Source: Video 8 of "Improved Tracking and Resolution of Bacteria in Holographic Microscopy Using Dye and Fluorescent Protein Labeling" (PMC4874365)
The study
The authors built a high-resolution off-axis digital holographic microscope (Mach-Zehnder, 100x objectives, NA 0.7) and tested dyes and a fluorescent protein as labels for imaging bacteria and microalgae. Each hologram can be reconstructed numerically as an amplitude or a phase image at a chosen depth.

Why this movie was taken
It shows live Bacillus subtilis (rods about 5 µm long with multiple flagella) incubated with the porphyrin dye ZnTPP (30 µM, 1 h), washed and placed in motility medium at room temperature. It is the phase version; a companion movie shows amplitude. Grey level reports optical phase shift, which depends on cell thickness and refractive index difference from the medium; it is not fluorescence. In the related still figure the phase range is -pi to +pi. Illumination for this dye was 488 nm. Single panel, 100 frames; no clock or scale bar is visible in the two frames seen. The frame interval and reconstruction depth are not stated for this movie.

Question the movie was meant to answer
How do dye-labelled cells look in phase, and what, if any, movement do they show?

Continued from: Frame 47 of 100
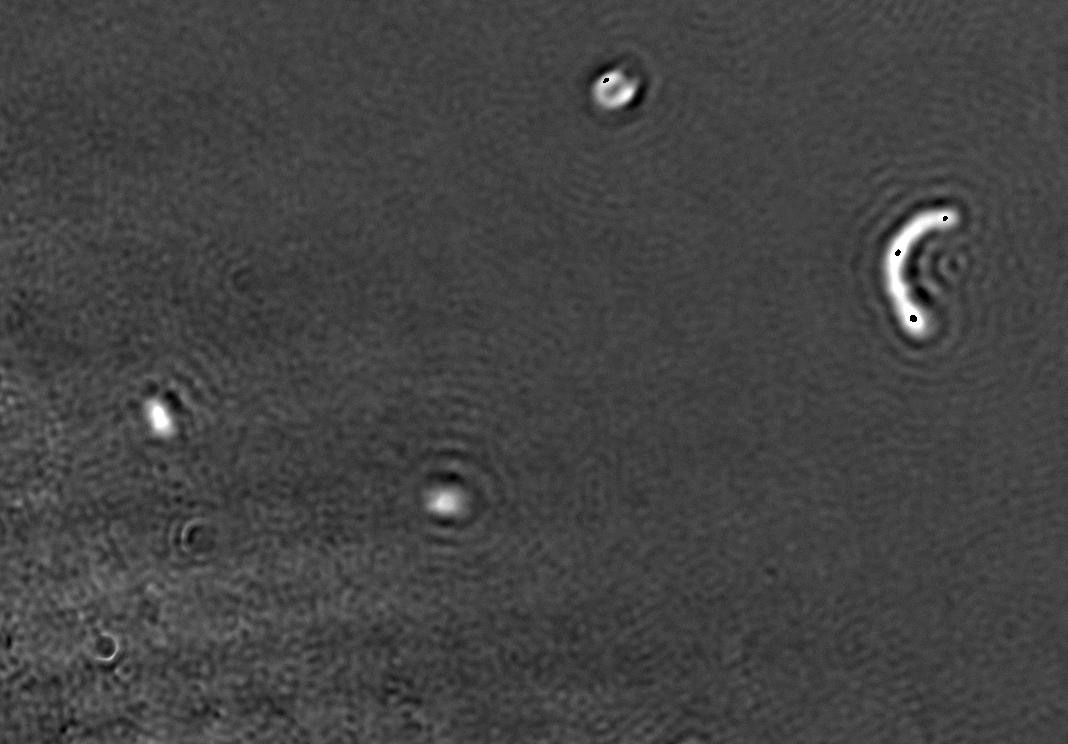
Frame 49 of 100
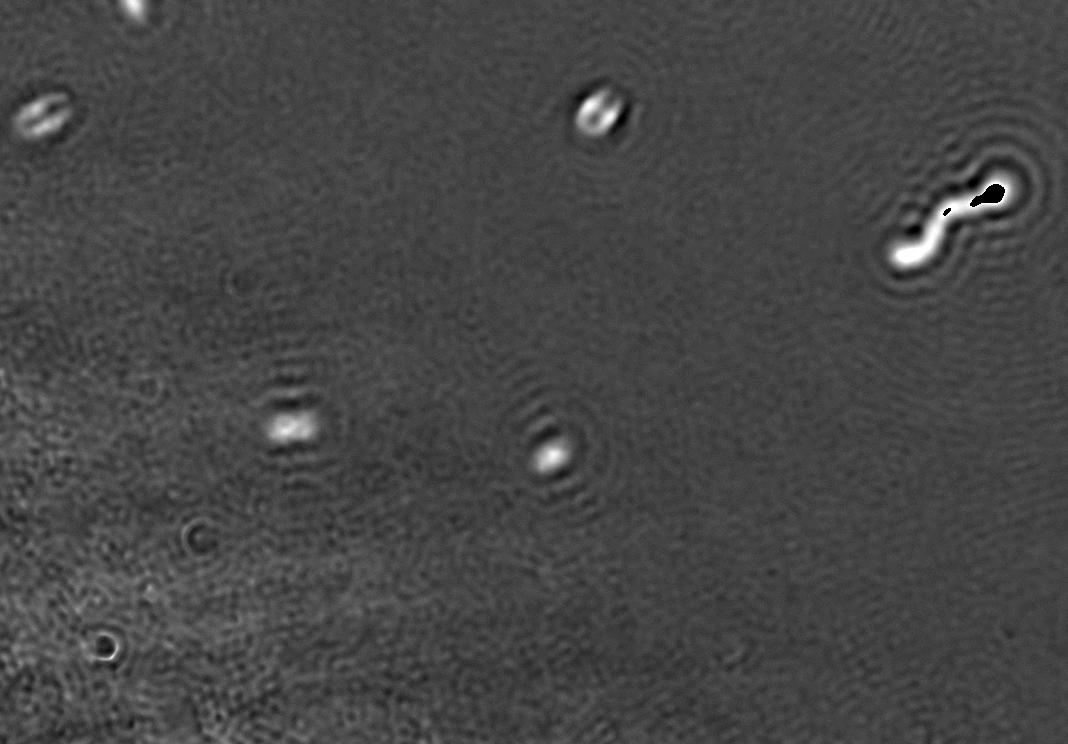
The outer left-hand swimmer finishes a turn and speeds away, much as a peritrichous rod would after its flagella loosened and bundled again, although the flagella remain unseen. Its axis swings from steep to nearly horizontal while it advances slightly, then it covers over twice that distance along the new axis. The inner swimmer takes nearly equal steps up and inward, so uneven frame timing cannot explain this acceleration.

The long swimmer travels up and rightward by about half its span as its C becomes a hook and then an S. Another quarter-turn in two to three frames keeps the rolling helical body favoured, but its axis also swings much shallower, so wobble or a course change accompanies the roll.

The short rod's ring opens into an oval with two bright edges as it drifts down and left; it is probably tipping away from end-on. A further rod swims in from the left, and another appears at the top.

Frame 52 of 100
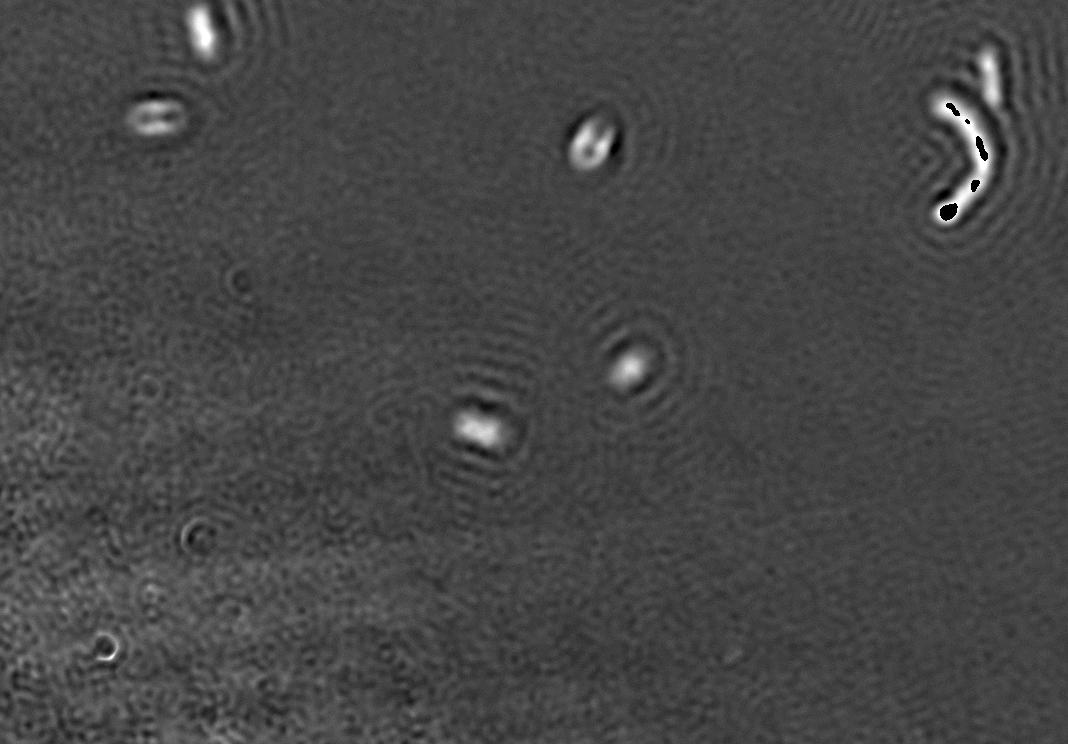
Flagellar thrust carries the two inward-moving middle cells and the left rod onward on separate courses. Frame 50 exactly repeats frame 49, so each cell's apparent acceleration is really two similar steps: all three swim at steady speed. The outer middle cell covers over three blurred lengths nearly straight while its axis rocks, as a body counter-rotating against its bundle would.

The newcomer at upper left behaves differently: it enters briskly, then almost stops and swings from oblique to steep while the others keep moving. A loosened bundle fits, though its flagella are unseen.

The long swimmer rises about half its span, from S to hook to wide C. That supports a rolling helix, but its axis swings to nearly vertical, so it also turns. A rod descends beside it without obvious deflection, possibly at another depth. The short rod slips about half a length roughly along its own axis, favouring weak propulsion, though drift remains possible.

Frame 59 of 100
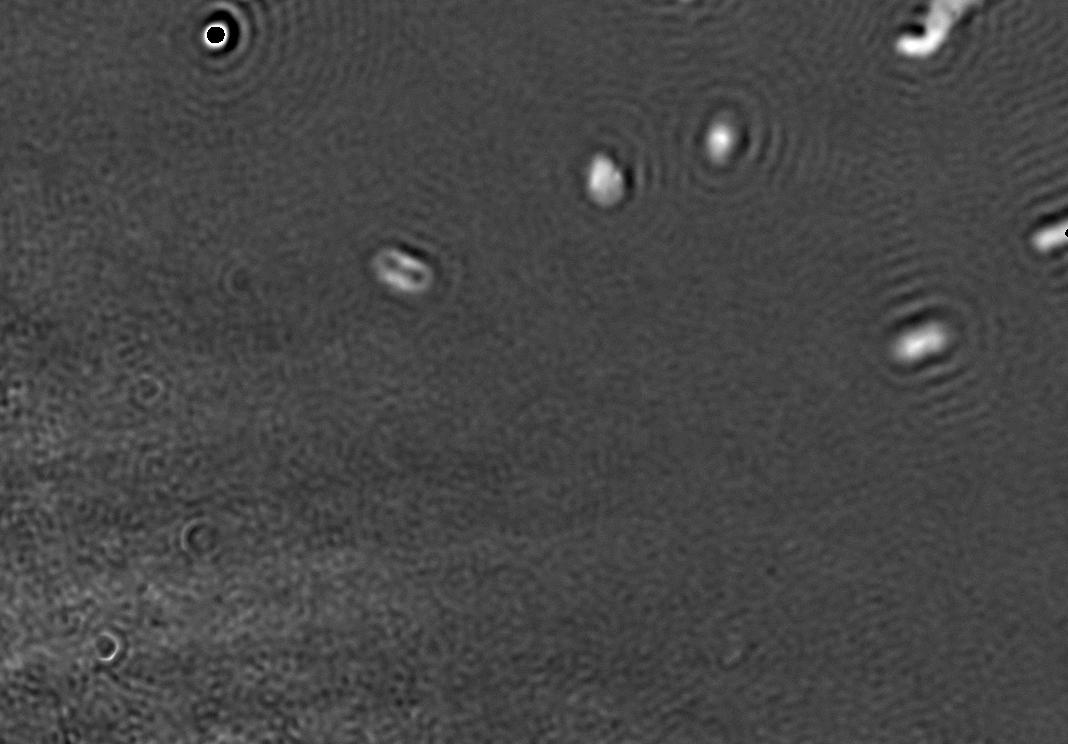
Flagellar propulsion now shows both sustained runs and abrupt reorientation. The outer middle cell crosses about eight of its blurred lengths with a rocking axis, the inner one runs upward and somewhat inward, and the left rod's path bends smoothly downward. Frames 54 and 57 exactly repeat the ones before, which accounts for the matching jumps in their otherwise steady travel.

The upper-left rod instead moves down about a length, swings from steep to nearly horizontal while backing up, then shrinks to a ringed, wrapped spot. It is probably end-on, its cytoplasm stacked along the light path. A loosened bundle fits, though none is seen. The short rod's earlier ring showed only specks of wrapping, and it is now an unwrapped oval, so oblique tilt now seems likelier than end-on; it barely travels while its axis rocks.

The long swimmer and descending rod overlap as a Y, then separate, so they are not joined. The swimmer's C passes through an S to a reversed C, consistent with a rolling helix, before it starts leaving at the top.

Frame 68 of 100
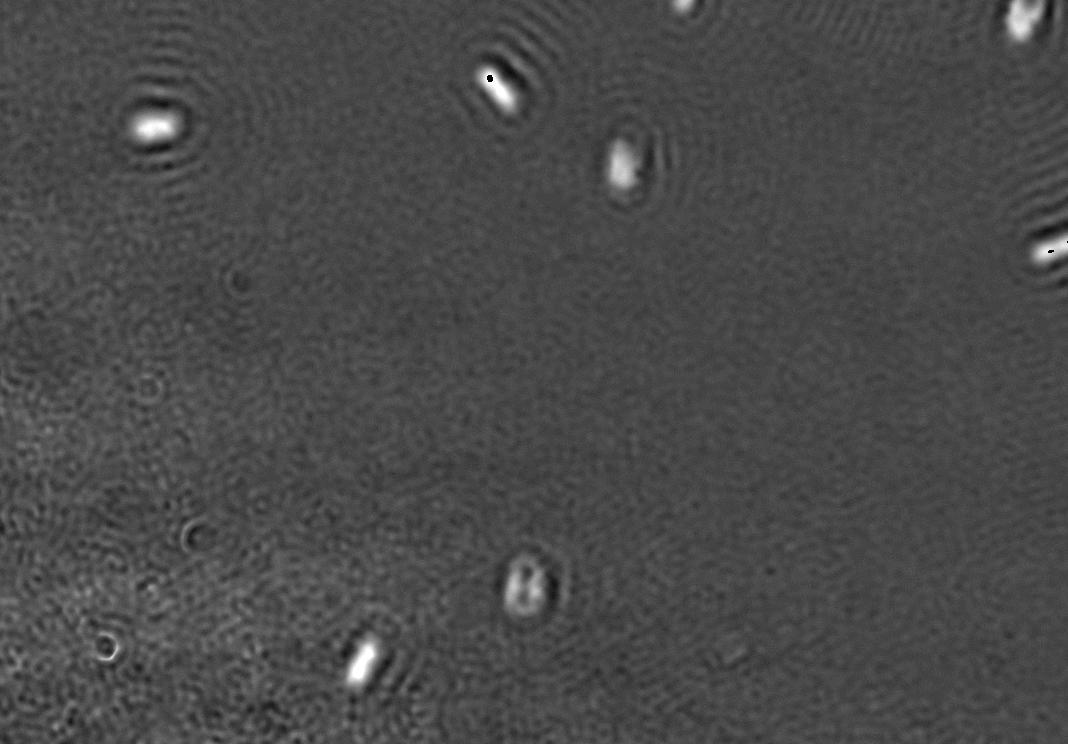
The upper-left rod recovers from its turn by tipping back into the focal plane: an elongated rod replaces the wrapped spot almost in place, strongly supporting the end-on reading. Its axis then rotates clockwise through nearly a half-turn while its slow path bends from downward to leftward. Continued one-way turning fits weak or unbalanced flagellar thrust, or surface circling, better than a brief tumble, though no surface is visible.

The left rod keeps running about one body length per step, its axis rocking as its path curves downward. It covers about seven body lengths while the short rod, now upright, merely rocks and shifts less than half a length. Poor flagellar function or tethering could explain that; no flow carries both.

The long swimmer and both middle cells leave. A rod entering at the top foreshortens, lengthens, runs right, then turns down, while another swims up from below, so motility persists.

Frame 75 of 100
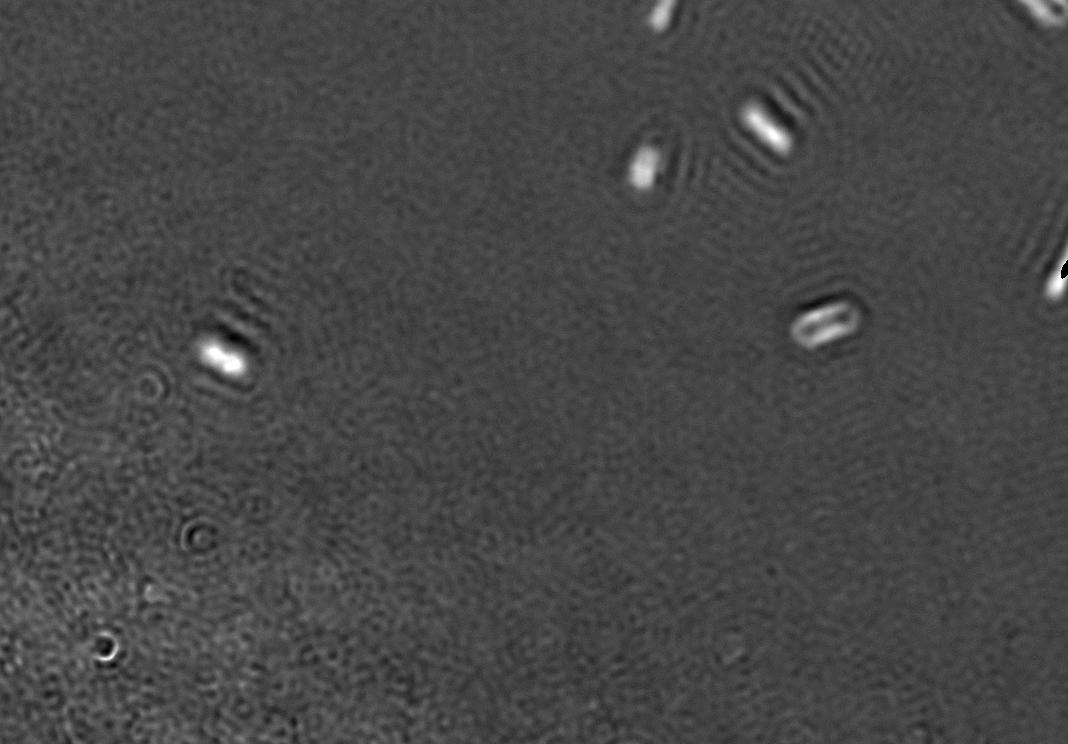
Flagellar runs continue, and two cells now show counter-rotation of the body especially well. The rod near the top swims steadily rightward while its axis flips repeatedly between opposite slants, as a body counter-rotating against an off-axis bundle would. The rod rising from below wobbles similarly along a path up and left. Both move about as far in each distinct image (frames 70 and 74 exactly repeat the ones before), so neither cell accelerates.

The upper-left rod speeds up relative to these cells and runs out leftward, its axis now rocking; this recovery weakens my case for persistently unbalanced thrust or surface circling. The short rod barely moves as the top rod passes close by, so poor propulsion or tethering still fits.

A rod swims in from the right, swapping wrapped spots for paired edges, probably by changing depth or tilt. The rising rod develops a mid-length waist; division is possible, but no septum is resolved. The left rod exits below.

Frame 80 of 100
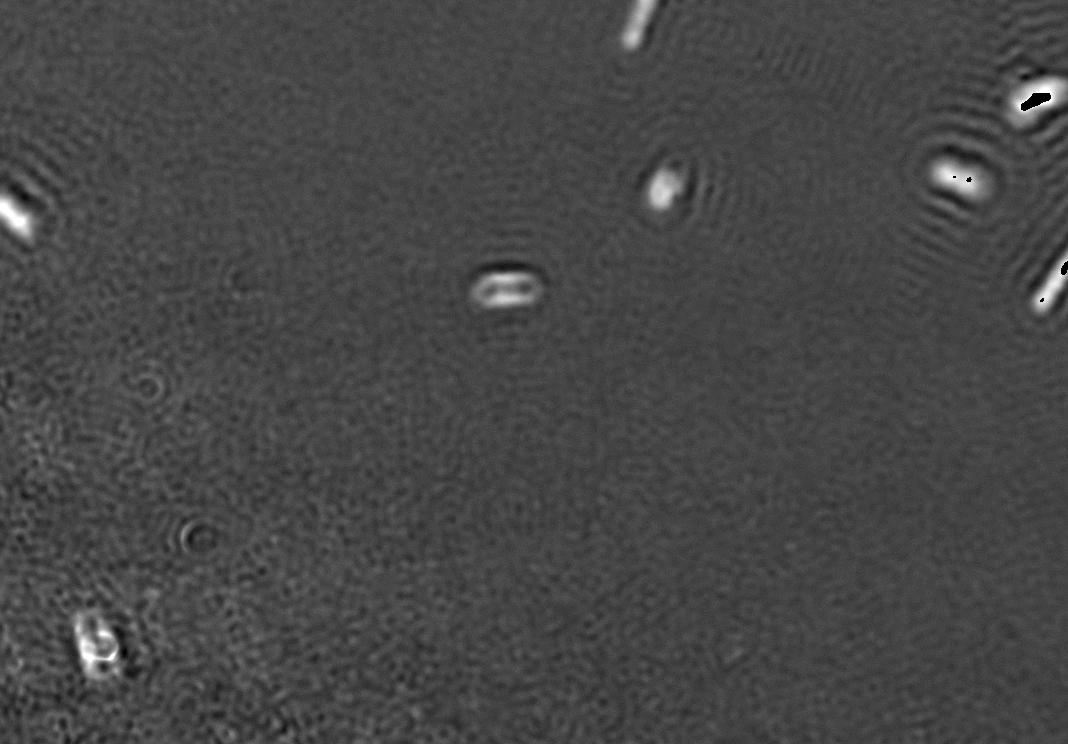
Flagellar runs dominate. The paired-edge rod turns inward from the right and crosses about five body lengths leftward, while the top rod runs rightward for over three and the rising rod nears the left edge. Their axes all rock, as bodies counter-rotating against bundles would. All three keep a steady pace: frame 79 exactly repeats frame 78, so the short last interval is not slowing. The rising rod's waist is not consistently visible as it turns, weakening the case for division.

The short rod shifts about half a length down and right, so firm tethering now fits less well than weak propulsion or drift. Two slim rods at the top and right edges creep along their own axes, probably swimming weakly. The upper-right rod instead swings through horizontal while moving partly sideways, as a reorienting cell might. Its large wrapped core appears where a second, out-of-focus cell crosses it in the matching amplitude movie, so two stacked cells explain it better than tilt.

A rod entering at lower left moves about one length upward. The ring inside it coincides with a fixed spot already there, so it is not evidence of an endospore.

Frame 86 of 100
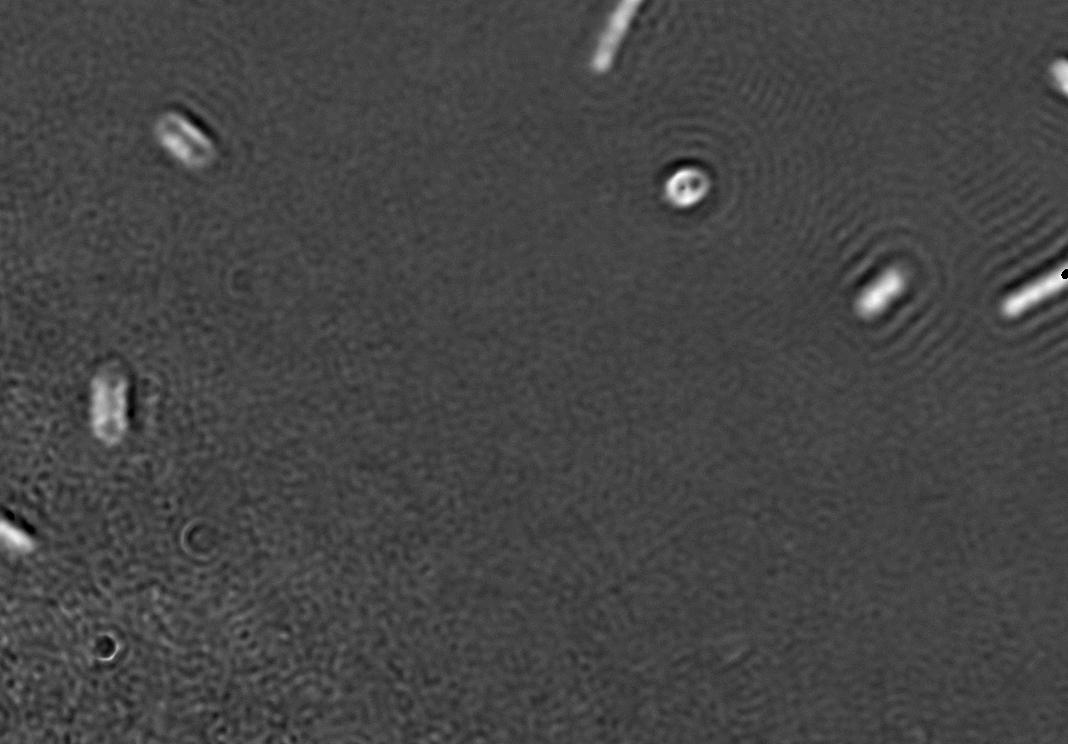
Flagellar thrust keeps three cells running steadily on different courses, so local flow cannot explain their travel. The paired-edge rod crosses more than five body lengths, its leftward path bending upward as its rocking axis settles along the new heading. The lower-left rod swims upward for over three lengths, leaving the fixed ring behind and confirming that the ring was not an endospore. Frames 82 and 84 exactly repeat the ones before, so similar displacements over one and two frames mean steady speed.

At upper right, three cells cross. The matching amplitude movie, which sees farther right, shows the rightward runner most likely continuing out past the right slim rod, while the out-of-focus cell that had lain over the reorienting rod emerges heading down and left. The reorienting rod itself stays near the edge. The crossing therefore needs no reversal, only cells passing at different depths, though their images merge briefly.

The short rod foreshortens into a two-spotted ring and shifts about half a length rightward, so tilt with weak propulsion still fits. The two slim rods creep inward; the visible part of the top one already exceeds an ordinary rod's length, suggesting an elongated cell or unseparated daughters.

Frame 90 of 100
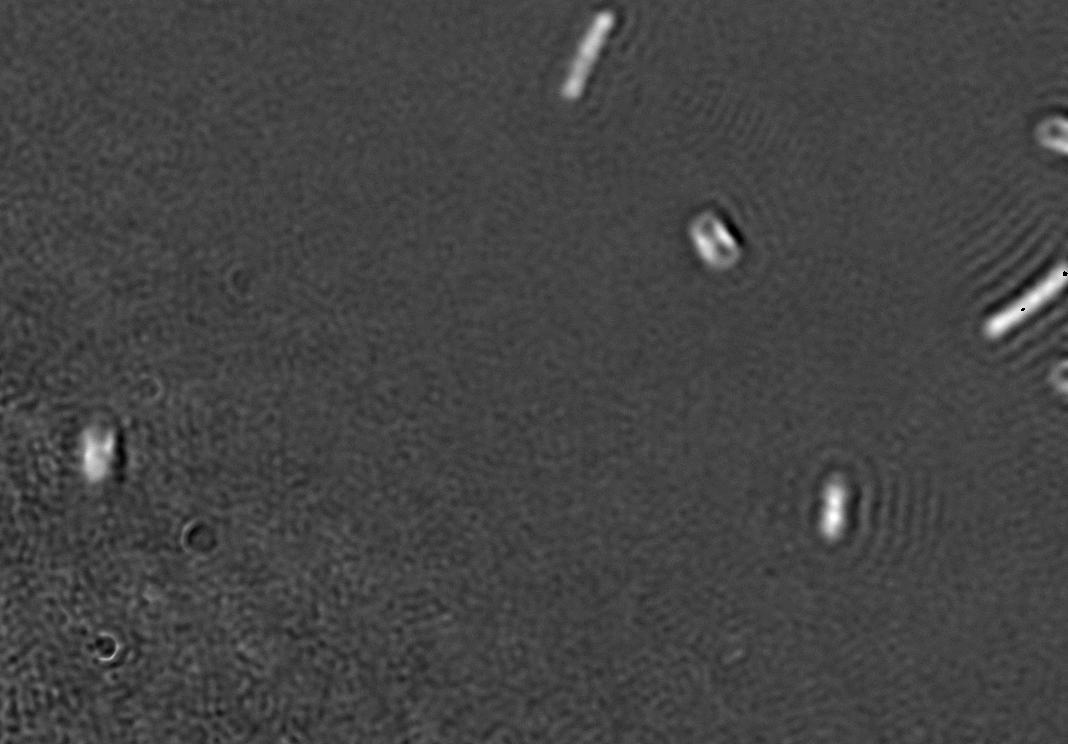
Flagellar control now gives contrasting courses. The lower-left rod, which had been running upward, advances slightly, foreshortens to a bright spot, then lengthens again and backs down about two-thirds of a body length. A loosened bundle that re-formed in a new direction fits, although reversal or wobble through depth cannot be excluded. The rod emerging from the right-hand crossing instead runs on for three to four lengths, a little over one per distinct image, its path bending from oblique to straight down as its axis follows. The paired-edge rod leaves at upper left.

The short rod's ring opens into a stubby, paired-edge form while it moves steadily down and right by about one length, ending aligned with its path. Active swimming after tipping back toward the focal plane is now likelier than tethering, though drift remains possible.

The slim top rod is now wholly visible and about one and a half times as long as most of its neighbours, so elongation or unseparated daughters still fit. The right slim rod, cut off here but whole in the matching amplitude movie, is at least as long; its dark spots shift along it, as wrapped phase would.

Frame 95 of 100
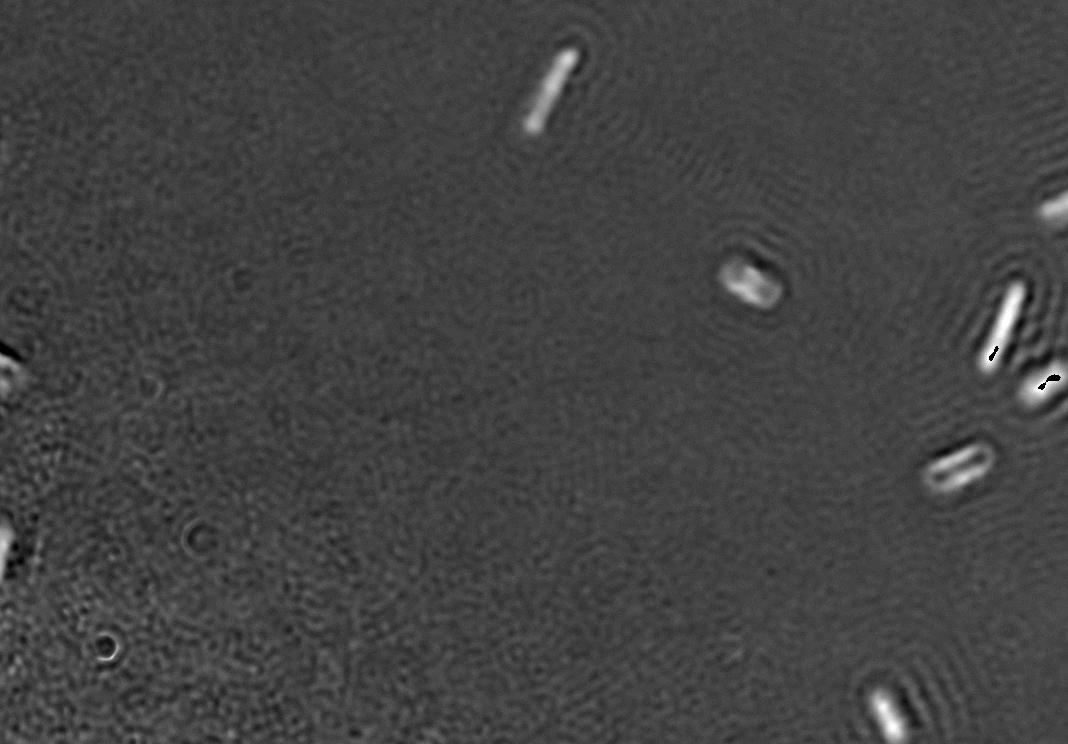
Flagellar thrust carries the descending rod on by more than three body lengths. Its path curves from straight down toward lower right and its axis follows, until it begins leaving at the bottom. Its pace is steady, since frames 92 and 94 exactly repeat the ones before. The lower-left rod follows its backward step with a longer move down and left to the edge, so its change of direction was probably a real reorientation rather than wobble through depth.

A paired-edge rod enters from the right, moving down and left while its axis swings steep and then shallow, as a body counter-rotating against its bundle would. The right slim rod instead pivots counterclockwise around its nearly stationary lower end. Weak tethering or unbalanced thrust could explain that. Now wholly visible, it is clearly longer than an ordinary rod, so elongation or unseparated daughters remain possible.

The short rod lengthens and turns while moving steadily down and right by almost one length, opposite in sideways direction to the creeping top rod. Weak swimming remains likelier than a shared drift.

